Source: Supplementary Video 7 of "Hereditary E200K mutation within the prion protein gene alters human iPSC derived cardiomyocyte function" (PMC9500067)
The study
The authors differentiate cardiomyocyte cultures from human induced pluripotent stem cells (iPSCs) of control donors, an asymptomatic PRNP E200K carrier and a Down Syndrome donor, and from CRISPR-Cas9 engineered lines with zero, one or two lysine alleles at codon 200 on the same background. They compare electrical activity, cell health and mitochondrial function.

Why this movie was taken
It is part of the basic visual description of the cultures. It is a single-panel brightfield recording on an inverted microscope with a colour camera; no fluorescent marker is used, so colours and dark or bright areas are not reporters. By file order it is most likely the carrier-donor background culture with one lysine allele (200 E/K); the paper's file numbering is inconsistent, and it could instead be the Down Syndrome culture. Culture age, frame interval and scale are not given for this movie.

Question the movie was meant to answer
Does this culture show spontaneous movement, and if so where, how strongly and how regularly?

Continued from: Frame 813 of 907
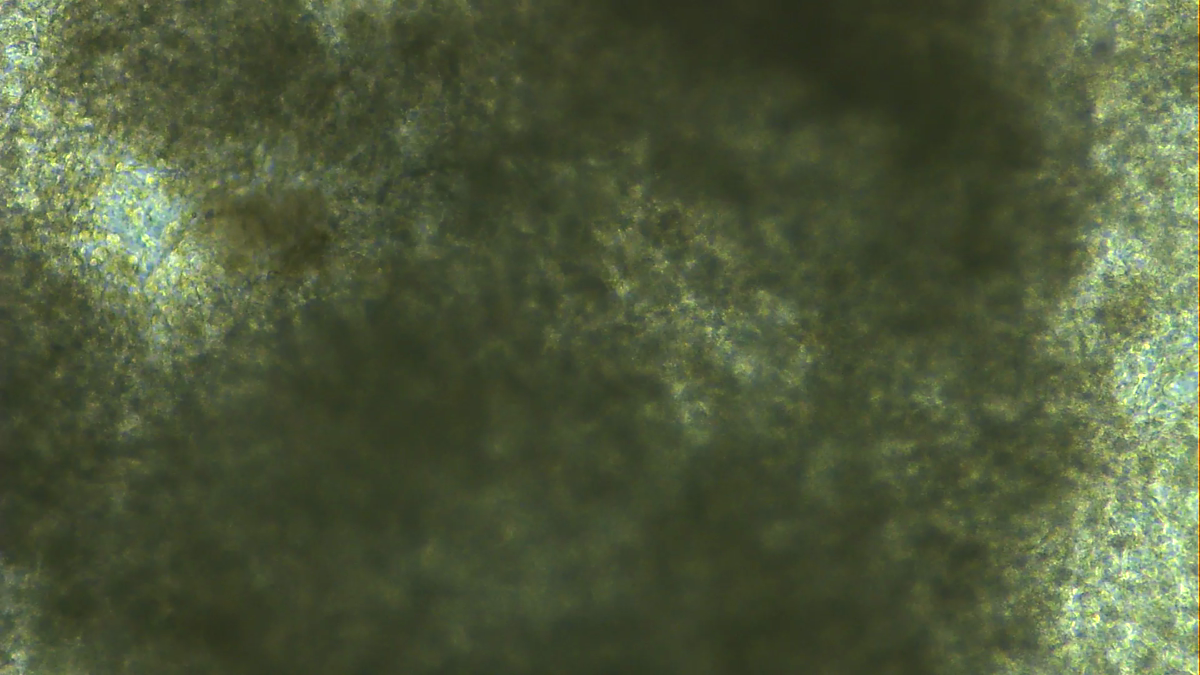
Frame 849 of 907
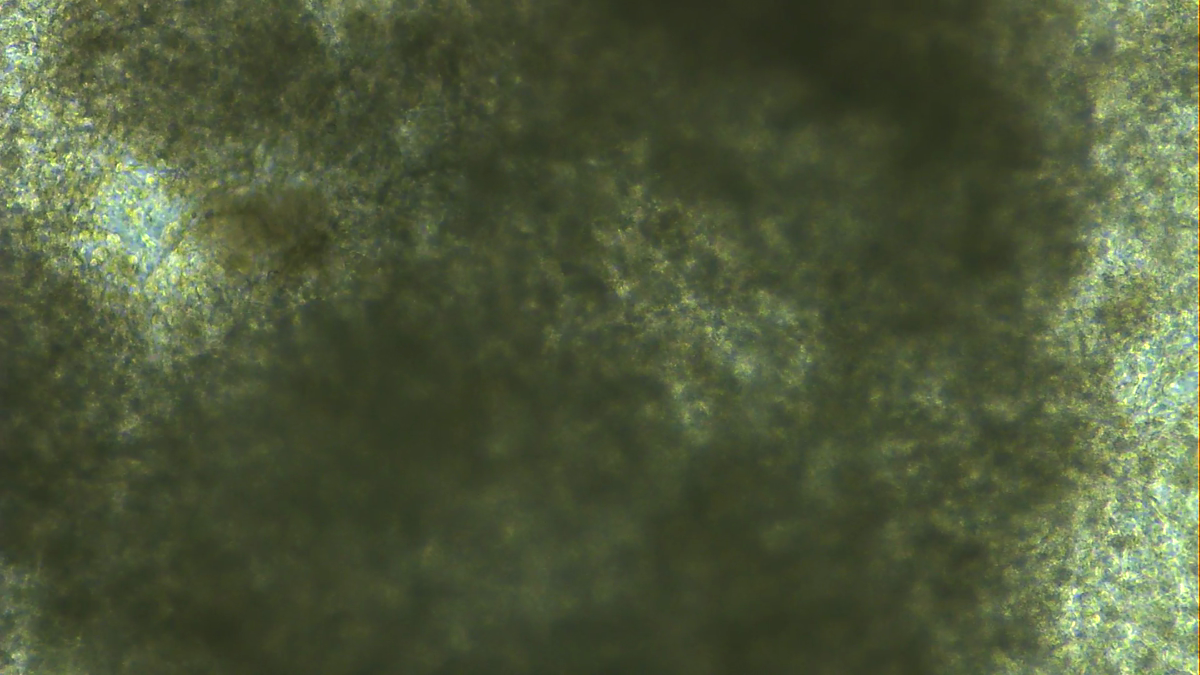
The muscle contracts once more and relaxes fully, its twenty-fourth beat. From rest through frame 825, the thin margin is strongly drawn in by 831, more than half recovered at 837, nearly home by 843 and close to rest by 849. The beat follows the twenty-third by about 36 frames, as that one followed the twenty-second. Three successive cycles near 36 frames now replace the alternation of longer and shorter ones, so the pacemaker has become slightly faster and steadier, though still slower than in the early recording.

At 837 the gap and clump on the opposite flank keep about two-thirds of their displacement, while the margin keeps less than half. At 831 both flanks had reached full shortening together. Late relaxation there is therefore well supported, and late activation is not. Slower recoil of thicker tissue or longer-lasting tension could cause it; displacement alone cannot decide.

Reach is undiminished, and the mass, soft at 837, regains much of its detail between 843 and 849, again just after its edge.

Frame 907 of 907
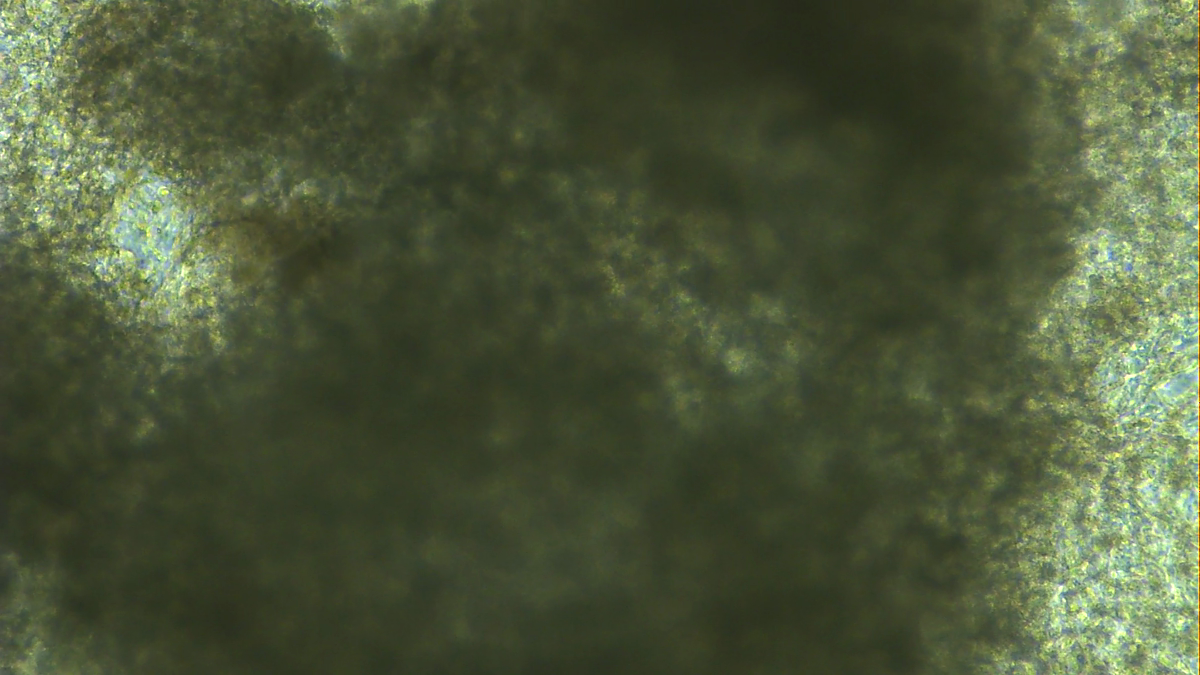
The muscle completes its twenty-fifth contraction, which peaks near frame 867, rests, and ends the recording in a twenty-sixth. The thin margin is about half recovered at frame 873, nearly home by 877 and still from 881 to 897. At 899 both flanks have begun to move inward, by 903 they are fully drawn in, and at 907 the margin has started to ease outward while the gap and clump are still almost fully displaced. Shortening within about four frames again outpaces release, and the thin margin again lets go first.

These two cycles last about 36–37 frames. From the first beat to this last one, 25 cycles average 35–36 frames, ranging from about 31–32 to 39, which supports one dominant pacemaker with modest drift and fluctuation.

The gap and clump keep about two-thirds of their displacement at 873, another instance of late relaxation without late shortening. The culture therefore beats spontaneously, strongly and fairly regularly across the visible tissue, without visible loss of reach. Movement alone cannot reveal genotype effects, mitochondrial function or which cells pace it.

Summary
The culture is a thick, layered tissue that beats by itself. In cardiomyocytes generally, pacemaker depolarisation spreads through gap junctions, calcium release drives myosin, and calcium reuptake allows relaxation; this movie shows only the mechanical result. From rest at frame 1, the tissue shortens within about four or five frames, drawing the thin margin on one flank and the gap and clump on the other toward the mass. The margin recovers over roughly ten frames, then the tissue rests before the next twitch.

There are 26 contractions. Cycles last about 34–35 frames up to the fourteenth beat (near frame 462), apart from a beat about three frames early near 220 and one about two frames early near 357. They then lengthen to a mean of 37, swinging between 36 and 39 until about 756, and settle near 36 afterwards. Reach stays within a few per cent from the first contraction (peak near 15–16) to the last, which is starting to release at 907. No lasting shortening builds up: the resting positions of both flanks drift slightly in the same direction, as the whole field would.

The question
Yes. The culture moves spontaneously, and the movie answers this clearly within its field. Movement converges from all sides on the thick mass; comparing relaxed frames 1 and 493 with contracted frames 683 and 903 shows the opposed inward pull. The distance from gap to opposite margin shortens by about 3% per beat. Local shortening is concentrated in the mass, where projected area falls by roughly a tenth, while the thin margin moves far but changes its own area little, so it is probably mostly towed. Out-of-plane motion makes these values approximate, and force is unmeasured. The rhythm is fairly regular, with no dropped beat: intervals average 35.5 frames with a standard deviation of 1.6. Rate in beats per minute, genotype effects and mitochondrial function cannot be judged.

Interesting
1. Both flanks shorten together, to within about half a frame, but release is staggered. The thin margin is half recovered one to two frames before the gap, clump and much of the mass, in beat after beat (for example 58, 194, 330, 837). Slower recoil of thick tissue, longer-lasting tension, or early pull-back of the margin by stretched tissue outside the field could explain this. In hiPSC-cardiomyocyte sheets, relaxation was instead reported to start centrally, and contraction at several sites despite one electrical origin (PMC7511828). Confidence is high for late release, low for its cause. Simultaneous voltage or calcium imaging with motion tracking would help.

2. Pace fluctuates. The early beat near 220 resets the rhythm without a compensatory pause, and the slower phase alternates longer and shorter cycles. Pacemaker fluctuation, a shift of leading site, or cooling are possible; hiPSC-cardiomyocytes beat faster when warmer (PMC10098744). One frame seems lost from the recording near 466, so losses during rest elsewhere cannot be excluded. Confidence is high for the slowing in frame counts, moderate for single early beats. Time-stamped, temperature-controlled recordings on electrode arrays would test this.

3. The mass regains contrast after its edge returns, as at 228–247 and 469–481, and goes on doing so through much of diastole. Viscoelastic settling or lingering weak crossbridge tension could cause it. Video compression may delay the finest texture, but coarse contrast and transmitted light also recover late. Confidence is high that it recurs, low for mechanism. Depth-resolved imaging and a myosin inhibitor with passive stretch would help.

